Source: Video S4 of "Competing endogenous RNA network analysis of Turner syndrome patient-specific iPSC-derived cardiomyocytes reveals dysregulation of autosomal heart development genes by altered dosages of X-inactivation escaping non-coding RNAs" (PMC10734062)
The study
The authors make induced pluripotent stem cells (iPSCs) from blood cells of healthy women (46,XX) and of people with Turner syndrome (45,X), differentiate them into cardiomyocytes with a three-step medium protocol, and compare the cells' behaviour and their coding and non-coding RNAs.

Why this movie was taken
It belongs to a loss-of-function test of one long non-coding RNA, lnc-KDM5C-4:1, hosted by the X-linked gene KDM5C. Wild-type iPSCs were transduced with a lentivirus expressing an shRNA against this RNA, then differentiated; this culture is filmed on day 8. Companion movies show wild-type cells with a control shRNA and Turner syndrome cells. The view is a single greyscale panel that looks like transmitted light, with no fluorescent marker described. Beating frequency was scored in cell clusters, four per batch, from three batches. Frame interval, movie duration and scale are not given, and no clock or scale bar is visible in the frames supplied.

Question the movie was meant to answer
Do the cells in this knockdown culture contract spontaneously, where in the field, and how often and how regularly?

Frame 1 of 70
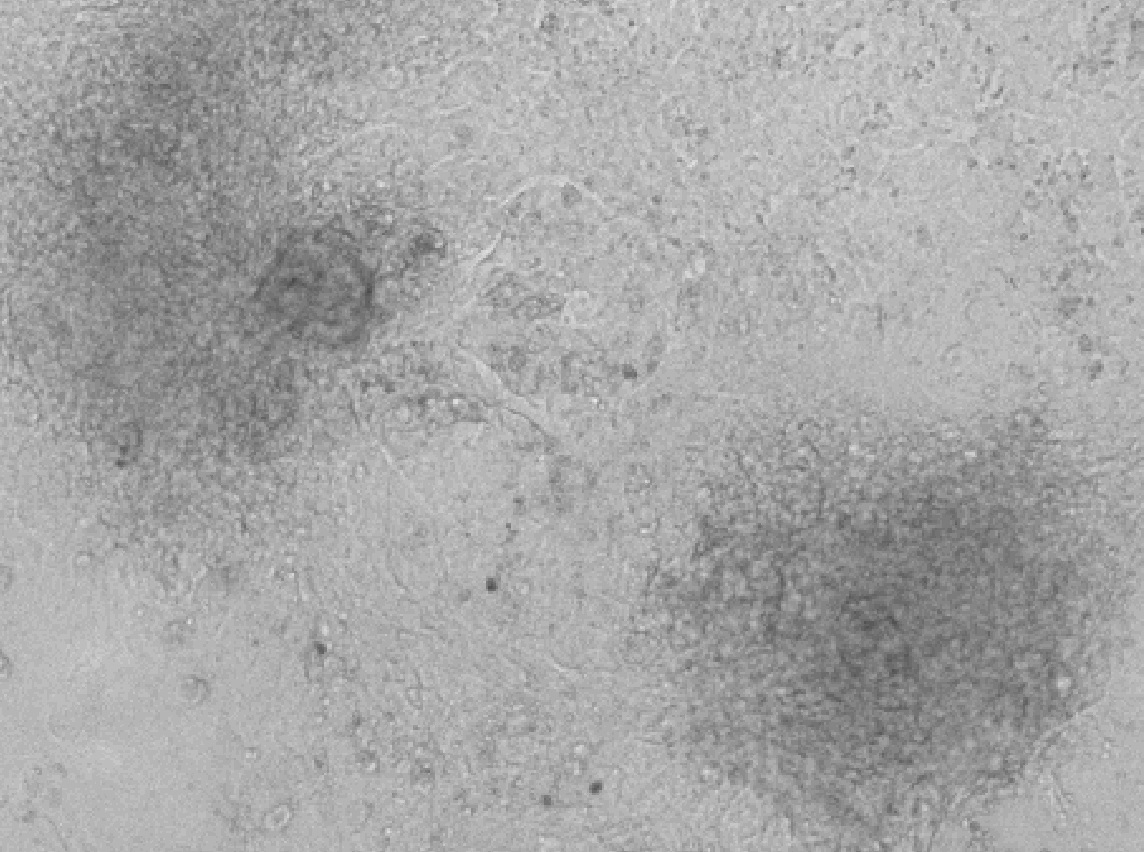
By day 8 the knockdown iPSCs have organised into a mixed culture: two thick mounds, where cells piled several layers deep absorb and scatter more of the transmitted light, joined by a thinner sheet with fibre-like strands and scattered small, dark, rounded bodies that are probably dead or shed cells. One mound carries a compact, sharply bounded knot on its flank; the other is broader and grades into the sheet. In other iPSC differentiations, beating usually starts at about this age and in such dense clusters. Immature cardiomyocytes there depolarise spontaneously, through pacemaker current and calcium cycling between the sarcoplasmic reticulum and the membrane; calcium entry triggers further release, sarcomeres shorten, and gap junctions spread the excitation so that a cluster pulls as one. Neighbouring non-muscle cells would be stretched passively.

The experiment asks whether lowering lnc-KDM5C-4:1, a transcript from an X-linked locus, changes that rhythm in cells that still have two X chromosomes, as a test of whether reduced dosage could contribute to the Turner phenotype. A single frame cannot show contraction, and without a marker the mounds are only candidate cardiomyocyte tissue. I would look for brief, repeated, reversible displacement within them, and whether both move together.

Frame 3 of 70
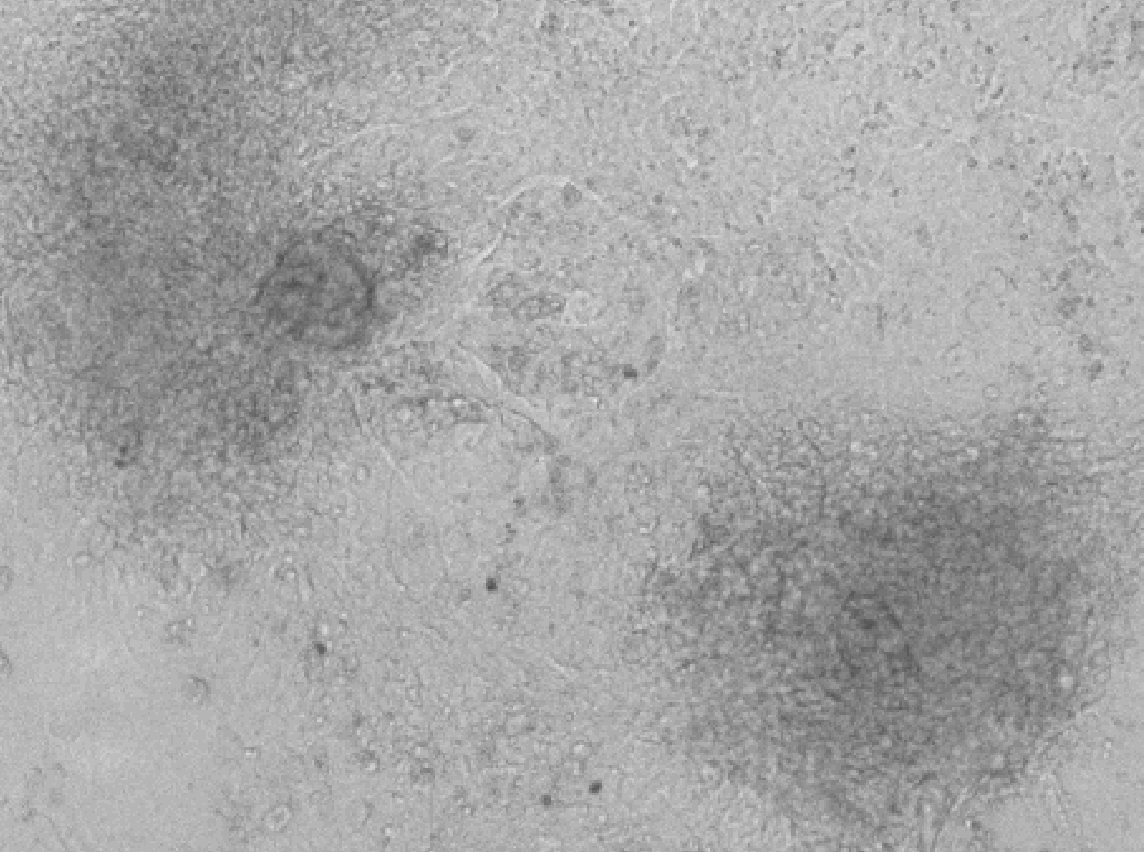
Both mounds appear to be relaxing, so the film probably opens in the middle of a beat. Across frames 1 and 2 the tissue holds its shape; then, in one step to frame 3, the broad mound spreads by a little over 1% of its area and its edge facing the thin sheet moves outward. The knot slides back by roughly half the distance it still has to travel across that step, moving with the mound that carries it. Dark bodies out in the open sheet shift far less, so stage drift cannot explain it. In cardiomyocytes this would be the phase when calcium is pumped back into the sarcoplasmic reticulum and extruded, cross-bridges detach and stretched tissue recoils.

That both mounds change in the same step suggests shared activation, or at least two clusters on the same schedule. The onset of this contraction is not on film, and no repeat has been seen, so a rhythm cannot yet be claimed for this knockdown culture.

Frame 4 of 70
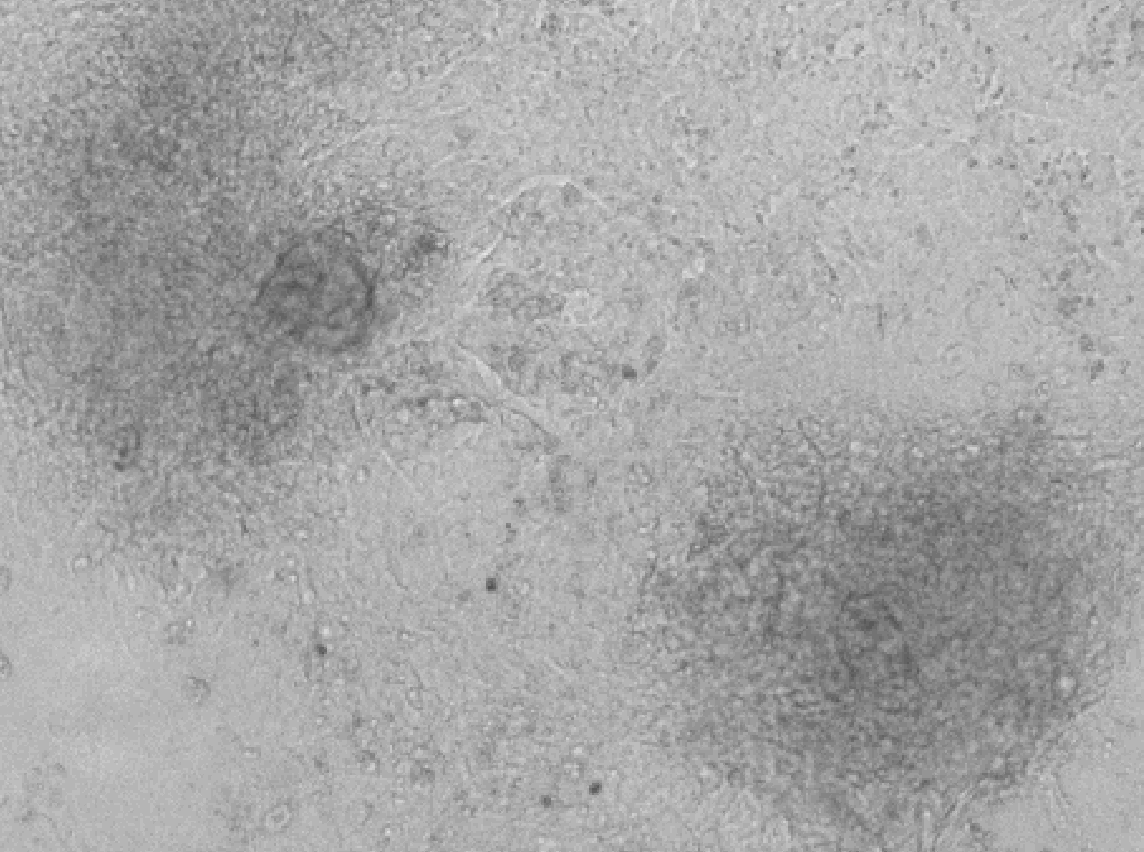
Relaxation continues in both mounds and is now well advanced. The broad mound has regained nearly all of the area it lost, yet its flank and border cells are still displaced together, so the tissue has lengthened before it has slid fully back into place. The other mound has also recovered more than half of its shortening, and the knot is nearly back to where it settles. Dark bodies in the open sheet barely move, which rules out drift; fine texture changes here because the tissue itself is moving.

Falling calcium would let sarcomeres lengthen within a step or two, whereas border cells and matrix return by elastic recoil. Uneven relaxation would also leave the mound shifted: muscle that lets go first is pulled toward muscle still shortened. This probable relaxation involves both mounds, but one relaxation alone gives no interval.

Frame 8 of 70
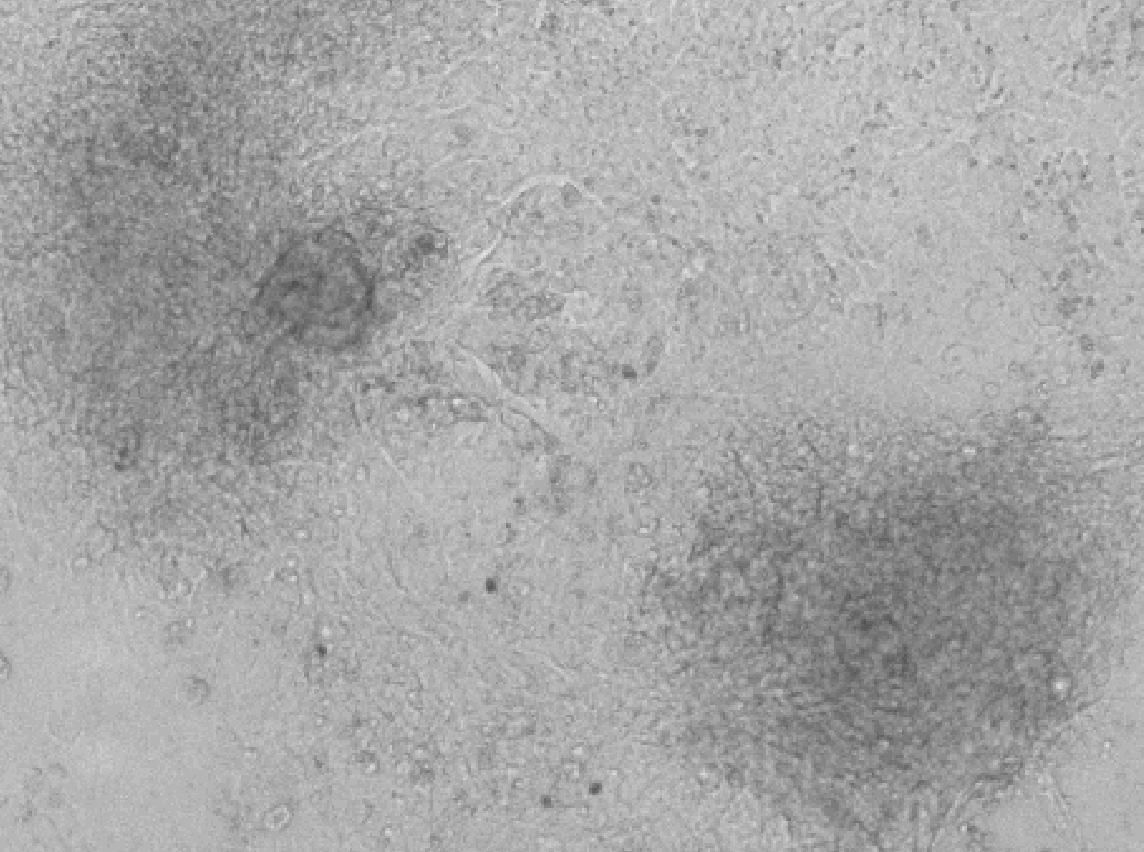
The two mounds finish relaxing, rest, and then begin to contract again together. The flank cell's quick step just after frame 4 is the last of the recoil: it slides back along the margin to its resting place, and both mounds then lie almost still from frame 5 to frame 7. By frame 8 the borders of the broad mound are drawn inward from several sides, its area down by about 1.2%, and the mound carrying the knot has begun to shorten too, by about 0.7%. The sheet between them and the dark bodies in it hardly move.

Convergence from opposite sides is what shortening muscle should produce and slow traction or focus would not. Cardiomyocytes have probably reached threshold during the pause, through pacemaker current and spontaneous calcium release, and calcium is now activating their sarcomeres. The broad mound is slightly further into the movement than the knot, so excitation may reach it first, though by less than one frame.

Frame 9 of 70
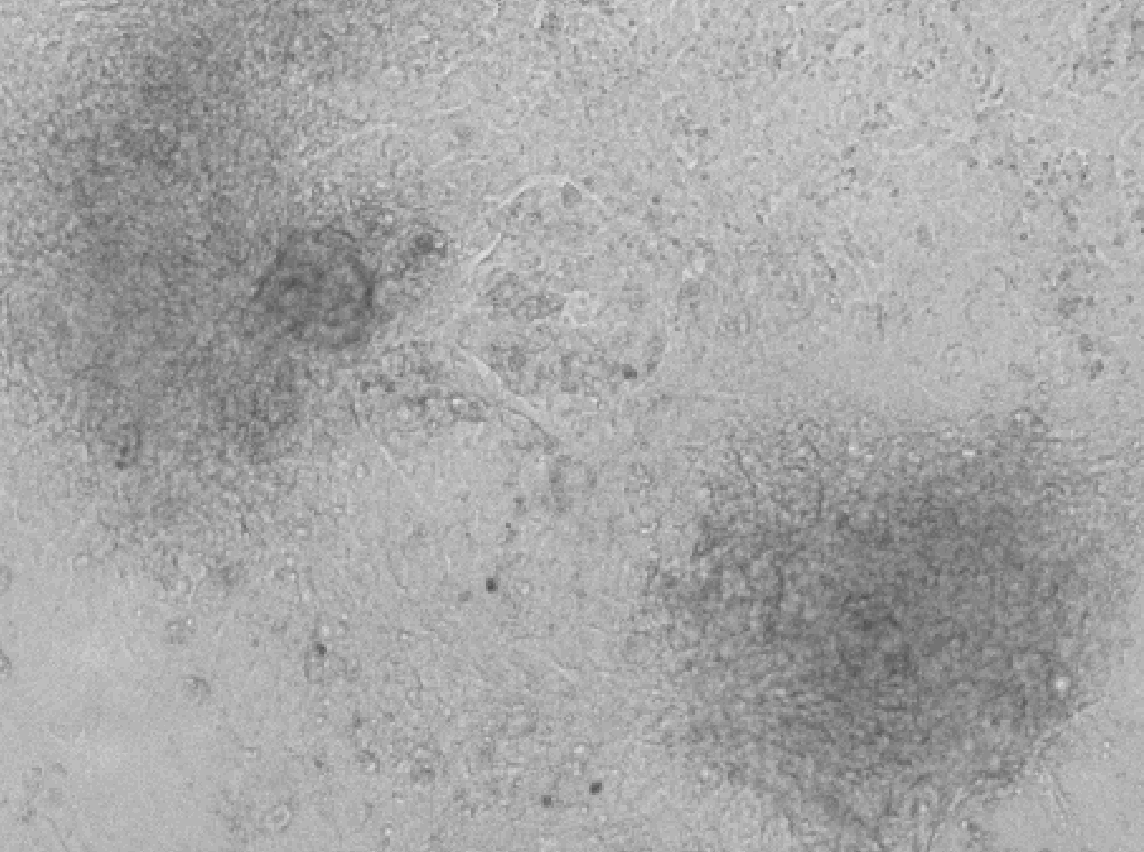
Both mounds are now strongly contracted. The broad mound has lost about 2.7% of its area, with its edge facing the thin sheet and its opposite border cells pulled toward each other, while the mound carrying the knot is down by about 1.3%. The knot is towed several times farther from its resting place than it was a frame ago. Its rim keeps its shape as it moves, so it may be carried by neighbouring muscle as well as shortening itself.

Shortening is fast, most of it within two frames, as expected when calcium entry triggers release from the sarcoplasmic reticulum and gap junctions spread excitation through each cluster. Each mound converges on its own interior, so one is not simply dragging the other. The sheet between them is stretched by about half a percent, as a softer link between two pulling masses would be.

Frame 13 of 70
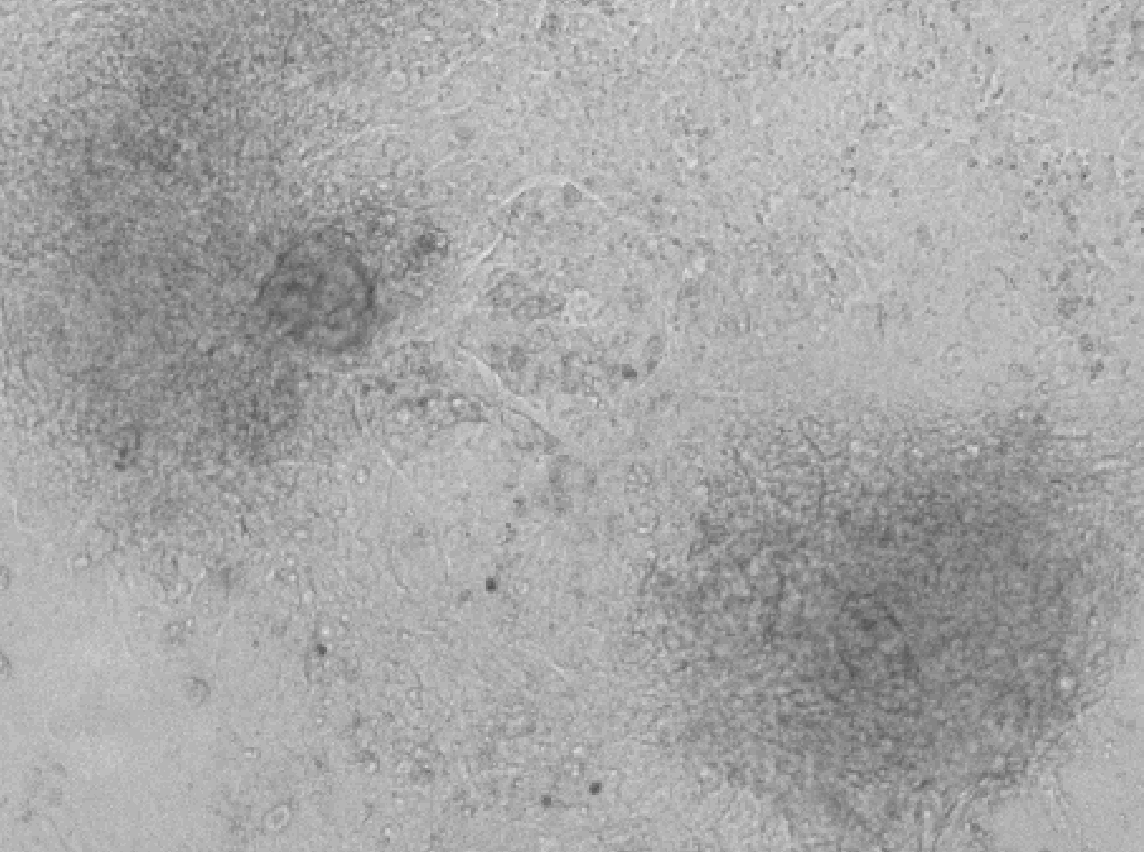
Both mounds hold their contraction and then relax, completing a full beat. From frame 10 to frame 12 the broad mound stays about 3% smaller and the other about 1.5% smaller, while the sheet between them is stretched by about 1%. By frame 13 the broad mound has regained its area but is still displaced toward its border, where a shortened band remains; the second mound keeps about two fifths of its shortening.

The hold is not static. The flank cell slides along the margin, and strands in the sheet shorten or are pulled about a frame later than the mounds. Regions therefore probably contract and let go at slightly different times and tow each other. In other iPSC-cardiomyocyte layers, attachment to rigid plastic gives such multiphasic, prolonged contractions [PMC9299844].

This relaxation follows the one near frames 3 and 4 by about nine frames, the first measure of an interval in this knockdown culture.

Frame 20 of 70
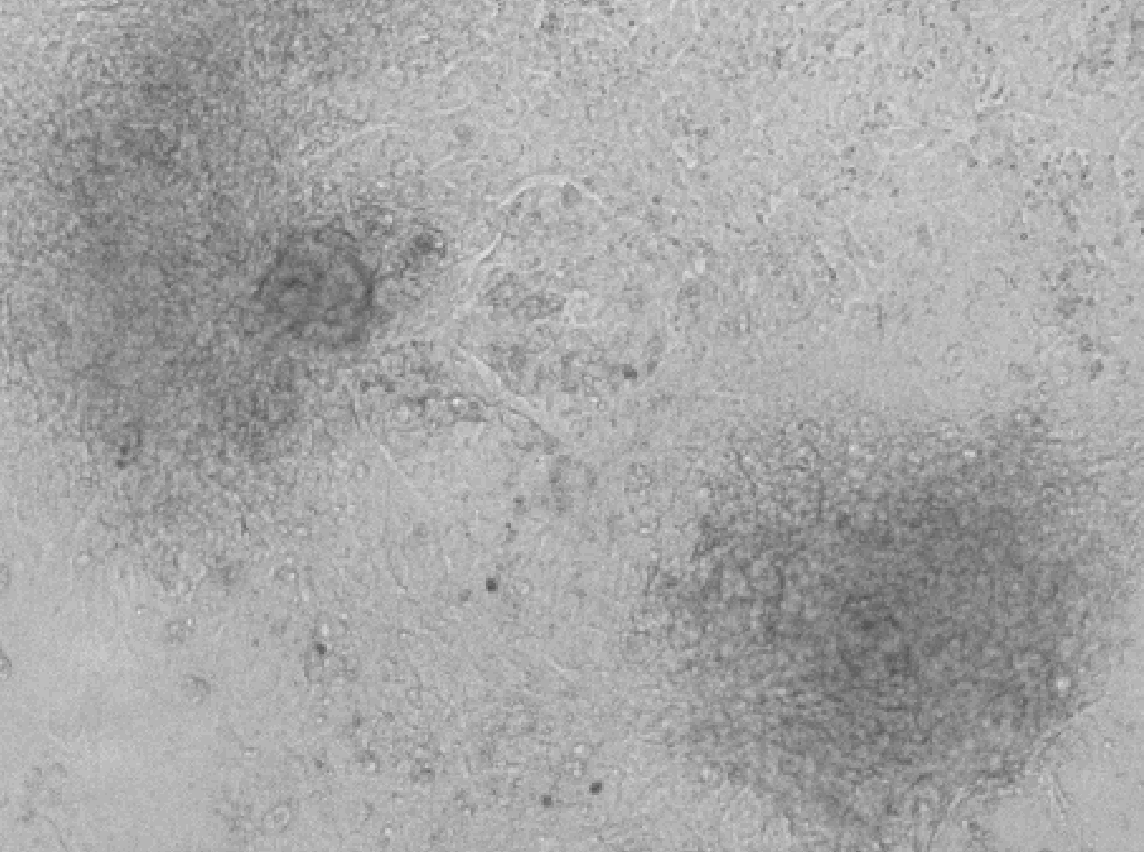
After a last small recoil at frame 14, both mounds rest from frame 15 to frame 19 and then contract together in a single step. During the rest, tissue positions are almost constant, as expected with low cytosolic calcium and long sarcomeres; immature pacemaking cells would be drifting toward threshold through pacemaker current and spontaneous calcium release.

At frame 20 the broad mound is abruptly about 2.9% smaller in area and the mound carrying the knot about 1.4% smaller, with the knot towed along. The sudden loss and change of fine texture across the field is this movement. So large a shortening within one frame means that excitation crosses both clusters in less than one frame interval, which favours electrical coupling through gap junctions over slow mechanical tugging.

Onset comes about 11 frames after the one at frame 8. The two mounds share both onsets, so they behave as one rhythm, though two onsets cannot show regularity.

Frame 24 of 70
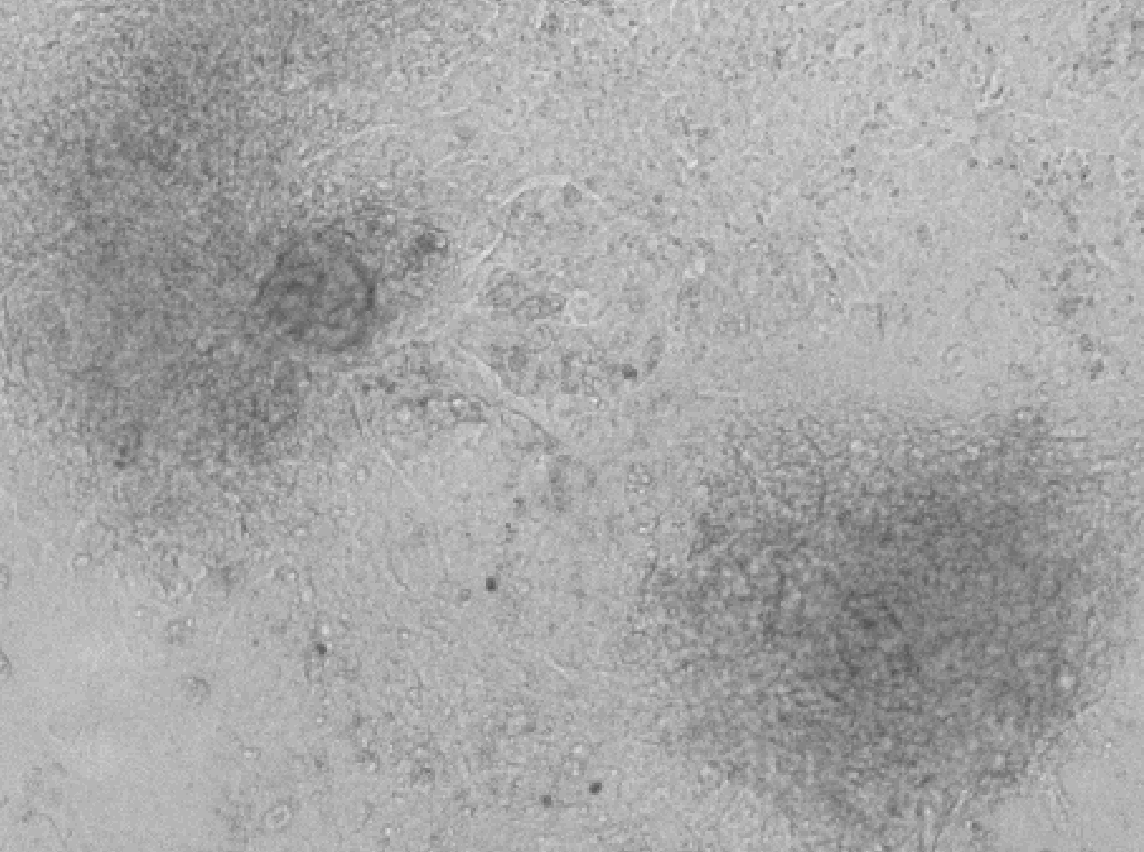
Both mounds hold their contraction through frame 23 and are relaxing by frame 24. The broad mound loses its shortening gradually, from about 2.8% of its area to about 0.9%, and the mound carrying the knot keeps about two thirds of its own for a step longer. The knot, pulled aside since frame 20, has travelled most of the way back. The flank cell, meanwhile, slides farther along the margin, because the tissue around it lets go unevenly and parts that remain shortened still pull on it.

Cardiomyocytes are probably clearing calcium by SERCA and sodium–calcium exchange at slightly different rates, so sarcomeres lengthen in one region while another still holds tension. The sheet between the mounds is stretched while they are shortened and loses that stretch as they let go, which supports two active masses joined by a more passive link.

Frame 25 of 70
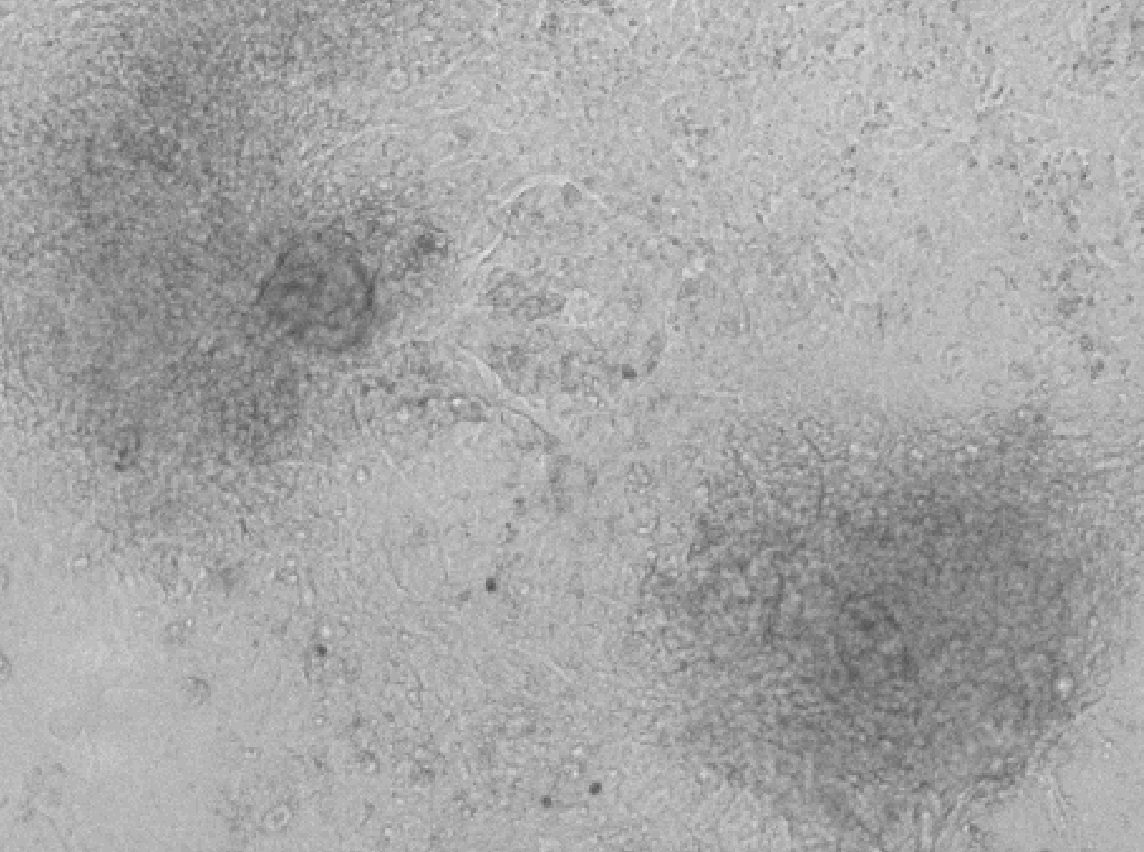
Both mounds are almost fully relaxed. The broad mound has regained its area and needs only a last slide to reach its resting place; its flank cell steps back along the margin in one quick recoil, and cells on the border return with it. The mound carrying the knot keeps less than a fifth of its shortening, and the knot itself is nearly home. Dark bodies in the open sheet hardly move, so the step belongs to the tissue.

Most calcium has probably been cleared and the last of the elastic energy in stretched border cells and matrix is being returned. The contraction lasted about five frames from half-shortening to half-recovery, similar to the previous one, with both shared by the two mounds.

